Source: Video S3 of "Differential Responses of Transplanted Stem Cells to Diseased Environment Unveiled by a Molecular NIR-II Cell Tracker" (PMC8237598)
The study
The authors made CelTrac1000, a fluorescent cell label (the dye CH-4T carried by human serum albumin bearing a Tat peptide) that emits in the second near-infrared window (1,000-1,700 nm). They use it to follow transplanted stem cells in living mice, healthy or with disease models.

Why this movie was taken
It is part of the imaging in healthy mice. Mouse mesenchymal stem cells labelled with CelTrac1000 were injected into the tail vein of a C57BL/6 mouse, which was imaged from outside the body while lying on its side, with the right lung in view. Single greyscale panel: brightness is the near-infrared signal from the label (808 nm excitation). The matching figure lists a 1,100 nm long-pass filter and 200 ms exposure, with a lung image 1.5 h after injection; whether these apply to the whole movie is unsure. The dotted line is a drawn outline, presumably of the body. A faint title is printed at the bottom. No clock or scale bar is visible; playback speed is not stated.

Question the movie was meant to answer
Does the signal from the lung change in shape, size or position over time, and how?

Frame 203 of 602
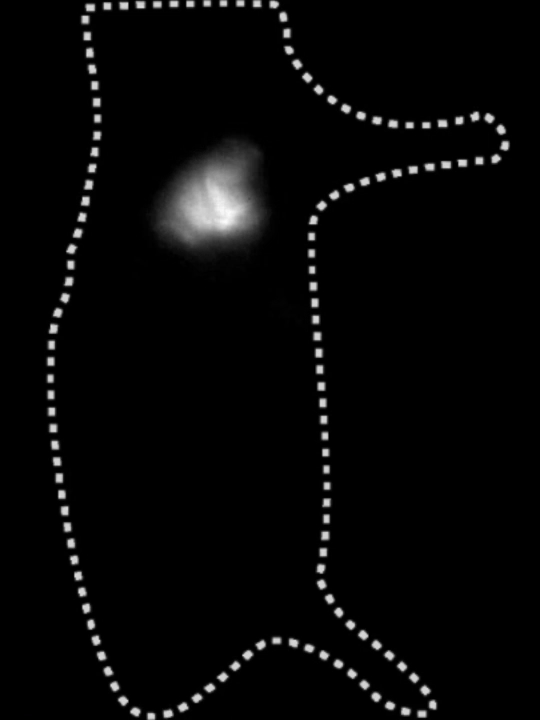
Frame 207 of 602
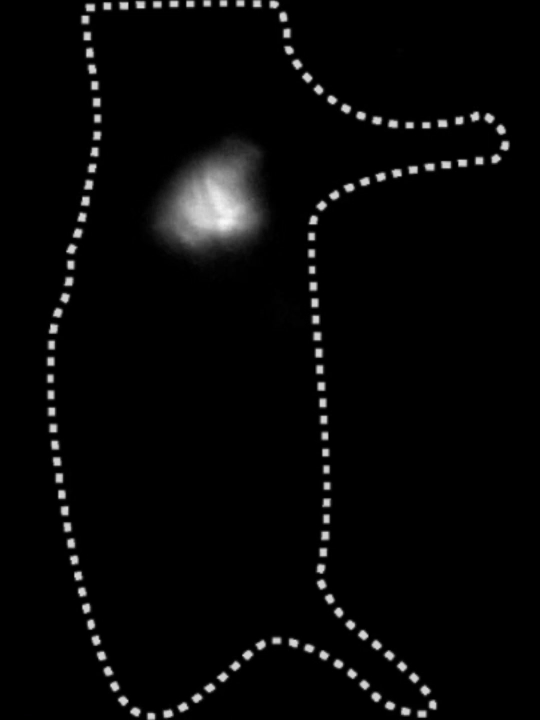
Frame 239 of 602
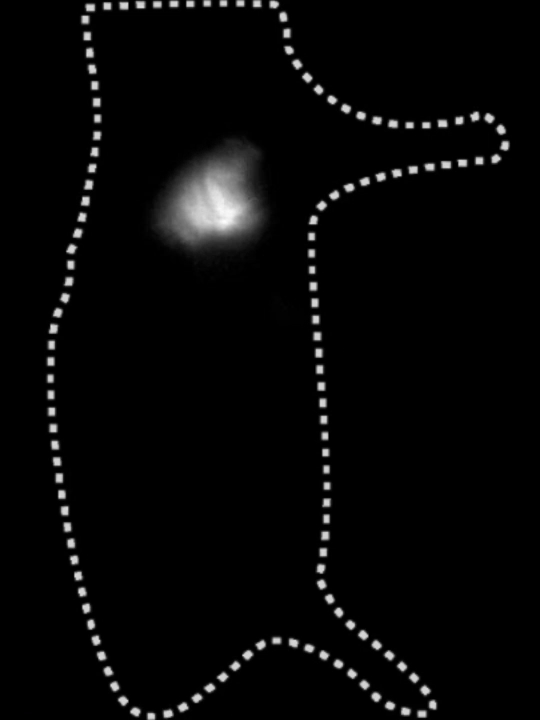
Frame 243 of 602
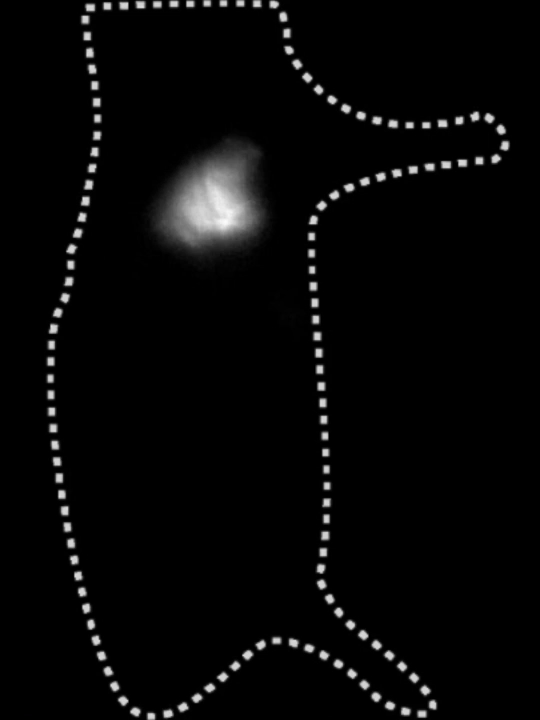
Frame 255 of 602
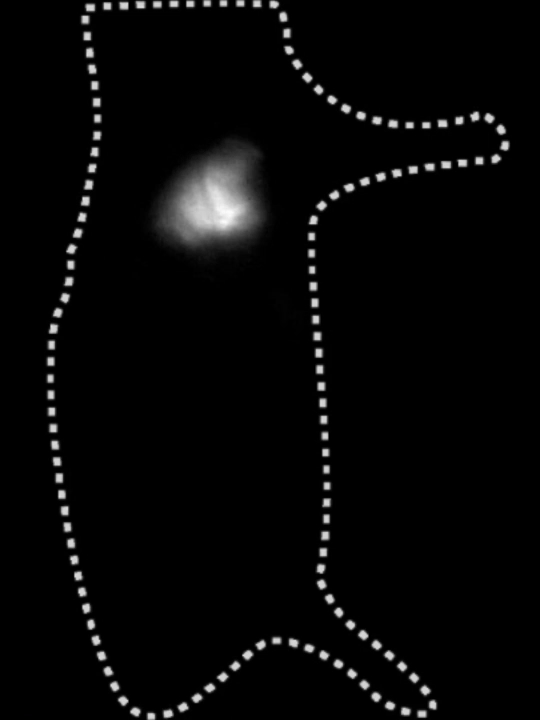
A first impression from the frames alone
The lung seems to fill and empty by different shape paths: ventral patch first, dorsal softening last. Frames at similar partial inflation do not look alike. At 257 (also 189 and the slow-motion image 411, from my notes) the ventral patch is bright and displaced tailward while the band is still nearly whole. At 191, 225 and 425 the lung is also enlarged, but the patch is not singled out and the dorsal and basal border is soft. One tidal motion run forward and backward should give the same image at the same volume. Lung tissue is known to show pressure-volume hysteresis. Inference: ventral and dorsal regions, perhaps different lobes, lead and lag one another, or lobes slide with friction. The diaphragm pulling while the ribs lag is another explanation.

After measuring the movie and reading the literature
Upper-front lung dims before each breath fills
In one mouse, lung images of similar size differ between filling and emptying (4 of 4 breaths where both were caught), mainly because the upper-front lung dims around the start of a breath and recovers on emptying; the proposed order, lower front patch first and back edge last, is not established.

What could not be shown comes first. The proposed order, ventral patch first and dorsal edge last, is not established. By edge position, patch against base is nearly one line and patch against dorsal edge is not consistently open. By registration a small patch lead appears in three of three low-inflation filling frames but reverses at higher inflation when the region is shifted. Cause is untested too: there is no airflow signal, wall marker or lobe boundary.

The underlying observation is real. In all four breaths where both limbs were caught, the earlier and later images differ in the same way, and the slow-motion breath has the same order. Images of equal area look different. The first reader's 189, 257 and 411 are filling and 191 and 425 emptying; 225 is assigned by resemblance. Frames 411 and 425 are one image each from a breath looped four times.

The clearest difference lies elsewhere, in the cranioventral lung. It dims by 8-13 grey levels of about 125 in the first image of each pair and is back at or above baseline in the second (4/4; 3/4 clearly above). Counted by time alone, the frame before inflation is dimmer than every resting control in 12 of 23 breaths, and in 10 of those the lung area has not yet changed. The apex shifts dorsally at the same time.

Blur during the 200 ms exposure contributes. Rest-plus-peak mixtures fit 257 and 327 well as images, and their cranioventral brightness is within the blend range, although the same blends overstate their edge shifts. Blends predict too little dimming in 375, 189 and 97, cannot brighten emptying frames, and cannot dim a lung of unchanged area.

Against my reading: the overshoot on emptying is not universal (slow-motion breath, frame 329), some breaths are followed by baseline steps that suggest a posture shift, and the 5/5 and 12/12 group counts are partly circular.

I infer that the upper front chest, or tissue over it, moves out of step with the diaphragm. Foreleg or body movement is not excluded, nor is an early cranial-to-caudal gas shift as seen in pigs with injured lungs. Dynamic CT in rats already shows that filling and emptying differ.

The paper shows these images in Figure 3f and plots total area in 3g, without comparing the two limbs. None of the three other movies gives a comparable view. One animal, one recording: a modest new case of known breathing mechanics.

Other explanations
1. Exposure blur along one reversible path, sole cause (0.1). For: fits 257, 327 images. Against: 97 and 189 residuals 3.0-3.2 rms vs noise 1.15. At matched patch shift, rest/peak blends predict cranioventral -1.8 to -3.2 for 375 (seen -8.3), -4.5 to -8.2 for 189 (seen -9.9), -5.2 to -9.7 for 97 (seen -12.8); 257 and 327 fall inside the blend range for brightness. Blends predict larger dorsal and base edge shifts than seen in all five rise frames, including 257 and 327, so a two-image blend is not adequate even there. Emptying brightness has the wrong sign for a blend in 4/4 tested.
2. First reader's reading, ventral patch leads, dorsal side lags, lobes sliding or tissue hysteresis (0.1). For: small patch lead at low inflation, 3/3 frames in two ROI sets. Against: near-closed edge plots, reversal at higher inflation in one set.
3. Cranial-to-caudal gas shift at onset, pendelluft (0.08). For: dimming with area unchanged (10 breaths). Against: no volume or flow; apex also shifts dorsally, which overlying wall motion explains.
4. Foreleg, shoulder or whole-body movement (0.1 as sole cause). For: apex, band and ventral margin shift dorsally together; baseline steps. Against: nothing decisive; no fixed body feature visible.
5. Display or editing artefact (0.02). Against: change is regional; noise correlation of successive kept frames 0.10; saturation minor.

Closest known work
Nearest opened: PMC3683027, dynamic 4D micro-CT in ventilated rats, 11 time points per breath, volume maps reproducing pressure-volume hysteresis and noting differential lung/rib-cage motion. Same: filling and emptying differ in a rodent. Differs: volumes and pressure known, ventilated.
PMC7900494 (opened): pigs with injured lungs; cranial nondependent deflation nearly simultaneous with caudal dependent inflation at the start of spontaneous effort at low PEEP. Same: cranial change at onset. Differs: injured lung, gas volumes by CT.
PMC6965186 (opened): X-ray velocimetry of ventilated mice; even aeration in a normal animal.
PMC7691344 (abstract opening only): rib cage-abdomen phase angle measured in anaesthetised rats.
Left as new: only that cranioventral dimming before area growth can be seen from outside by labelled-cell fluorescence in one spontaneously breathing, side-lying mouse.

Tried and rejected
Single-path blur: mixtures and blends matched on patch shift fail for 375, 189, 97 and for emptying frames; they partly succeed for 257 and 327. Patch-vs-dorsal and patch-vs-base loops: edges, registration with two ROI sets; not robust. Drift: baseline steps exist, so each breath was measured against its own earlier frames, with resting controls. Matching the slow-motion breath to a main breath by noise was inconclusive, so it may not be an independent breath. Other movies: no comparable view.

